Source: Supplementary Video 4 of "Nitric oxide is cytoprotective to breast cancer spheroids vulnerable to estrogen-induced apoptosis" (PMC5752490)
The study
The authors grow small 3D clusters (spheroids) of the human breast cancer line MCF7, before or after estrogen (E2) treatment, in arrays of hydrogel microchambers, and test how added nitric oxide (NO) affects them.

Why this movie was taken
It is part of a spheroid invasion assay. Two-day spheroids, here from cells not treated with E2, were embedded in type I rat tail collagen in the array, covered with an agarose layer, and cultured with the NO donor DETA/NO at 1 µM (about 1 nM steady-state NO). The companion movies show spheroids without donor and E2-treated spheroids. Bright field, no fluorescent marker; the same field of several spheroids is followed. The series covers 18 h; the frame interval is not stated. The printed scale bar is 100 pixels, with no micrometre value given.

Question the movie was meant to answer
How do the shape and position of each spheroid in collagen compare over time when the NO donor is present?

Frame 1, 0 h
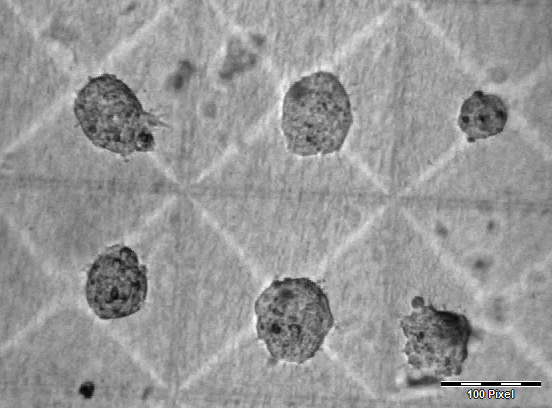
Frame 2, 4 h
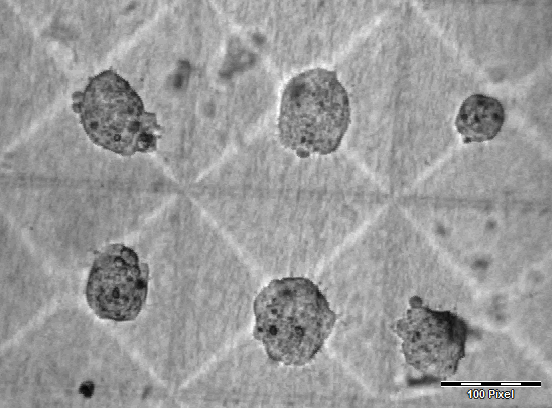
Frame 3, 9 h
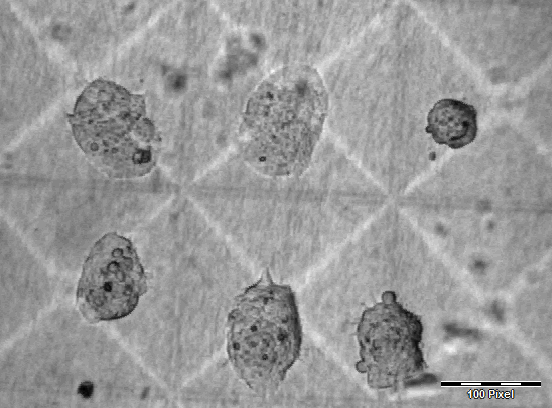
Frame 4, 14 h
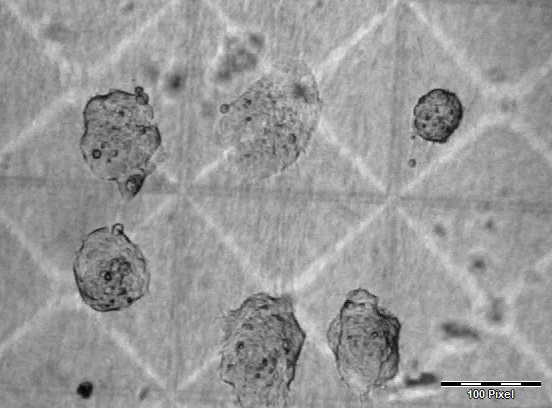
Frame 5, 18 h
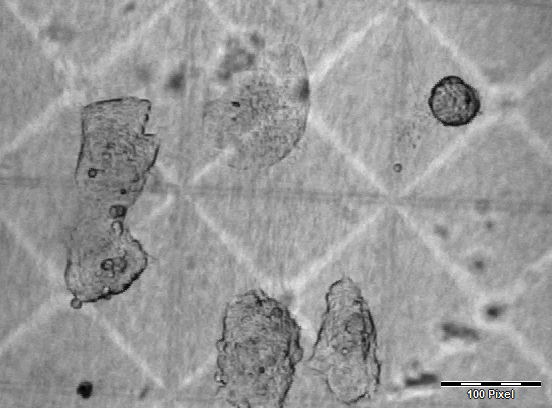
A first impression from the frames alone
Two spheroids in neighbouring chambers are joined by an advancing multicellular sheet rather than by rounding together. Seen: the gap narrows between 9 and 14 h as the oval spheroid tapers toward its neighbour. By 18 h a thin sheet spans the former gap, and both bodies flatten instead of rounding into one ball. The centres of the two bodies approach little, so the tissue between them lengthens to close the gap. Known: tissue spheroids in contact usually fuse like liquid drops, driven by cohesion and surface tension. Inference: joining here is driven by spreading and wetting, perhaps guided by collagen tensed between the pair, with new junctions formed on contact. Overlap at different depths is not excluded.

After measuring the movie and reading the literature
Two nearby tumour clusters move together and join
In one collagen-gel movie with a nitric oxide donor, one pair of breast cancer cell clusters out of seven neighbouring pairs flattened, moved toward each other and looked joined at the last time point, much as other cell clusters in gels are already known to bridge and fuse.

What cannot be tested comes first. The movie has no depth, junction or fibre information and no spacing-matched control, so it cannot show why the clusters join or whether the donor matters. It shows shape and position only.

One of seven neighbouring pairs of MCF7 spheroids in this field looks joined at 18 h. Figure 9A shows the same field, so the treatment is known. The gap falls from 88 px to 30 px at 14 h and to none at 18 h; it then holds material outside the range of empty background, and the lower body's facing rim is gone. The stage is steady to 3 px. Frame 6 copies frame 5, so this rests on a single image, and the left edge of the bridge is faint.

The reader's key argument fails. The centres do not stay put: they come 40% closer, 167 to 101 px, more than half of it before visible contact. Both rear edges follow. The bodies travel as well as spread, the upper one nearly doubling in area. At most about 4 h have passed since contact, so lack of rounding does not separate spreading from drop-like fusion.

Other measurements limit the claim. Between 4 and 9 h four of the six spheroids shift left together by 28-41 px, which suggests that the gel moved or that migration was shared. A second close pair narrows from 69 to 6 px, but its left member moves away while the right one follows, so it does not support mutual attraction. Two other pairs end with centres more than 30 px farther apart. Shared movement also occurs in companion movies.

The best account of the joined pair is spreading and translocation until contact, then early fusion (inference, about 60%). Overlap at different depths is the main rival (about 20%); gel movement may contribute.

No pair joins in the three companion collagen movies, but their spheroids began farther apart than the two closest pairs here.

The paper pictures the joined pair but describes only flattening and longer migration; its other supplements do not mention it. Nearest in print, gap-separated stem-cell spheroids in hydrogel bridge and fuse by migration. Breast tumour aggregates coalesce through bridges in Matrigel, and breast structures merge through collagen tension. What is left as new is one MCF7 pair under nitric oxide donor. Two-colour, spacing-matched pairs imaged in depth with beads in the collagen would test it.

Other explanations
1. Overlap at different depths without junctions (about 20%). For: single-plane bright field, faint left bridge edge. Against: no crossing outlines, lost rim, one continuous right outline.
2. Shift or contraction of the collagen carries the spheroids (about 15% as main cause of this pair's approach; likely contributor in the field). For: four right-hand spheroids shift left together between 4 and 9 h while the left two do not, coherence 0.76. Companion coherence is 0.68 (4 spheroids), 0.62 and 0.21, so shared movement is not unique to this movie. Against: the left pair approaches vertically, in opposite directions, with large shape change. The tracked fixed marks may lie in agarose and cannot rule it out.
3. Pull along tensed collagen between the pair (contributor, about 10%). For: mutual approach before contact in 1 pair. Against: no fibres seen; the second close pair is not mutual, as its left member moves 34 px away from its partner, which follows by 91 px; two of seven pairs move apart in centre distance by over 30 px.
4. Chance meeting of a pair that started close: compatible, not excluded.
5. Stage drift or splice in frames 1-5: rejected.

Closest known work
Nearest: PMC10189430 (opened, passages). Stem-cell spheroids separated by a gap in hydrogel expand by migration, bridge close neighbours and fuse. Same: migrating tissue closes a gap in a gel. Differs: stem cells, other gel, fusion mostly between days 1 and 3.
PMC5338862 (opened, passages): breast tumour-derived aggregates coalesce in Matrigel through cell bridges; melanoma forms long flat aggregates. Differs: specialised bridging cells, about 100 h for breast lines, no NO.
PMC8378843 (opened, passages): twin lung-cancer spheroids on collagen migrate differently from single ones; outgrowth on a gel.
PMC3972096 (opened, passages): breast epithelial structures merge through collagen tension over two weeks.
PMC10875056 (opened, passages): MCF7 spheroids in collagen; no fusion in the searched passages.
PMC7387529 (not opened, abstract only): spheroid fusion departs from the liquid-drop model.
Left as new: one MCF7 pair in collagen with NO donor, joined within 18 h.

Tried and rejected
Automatic texture segmentation failed on thin bodies in frames 3-5; hand outlines with jitter were used. Small-crop registration gave false shifts; template tracking replaced it. Frame 4's gap texture (SD 10.4) exceeds background, but bodies touch that region, so it is not counted as a bridge. Mutual attraction as a field-wide rule was tested on all 7 adjacent pairs and rejected: edge gaps narrow clearly in 4 of 7, little in 2, widen in 1, with a shared leftward shift. A donor effect on joining is untestable because initial spacing differs.

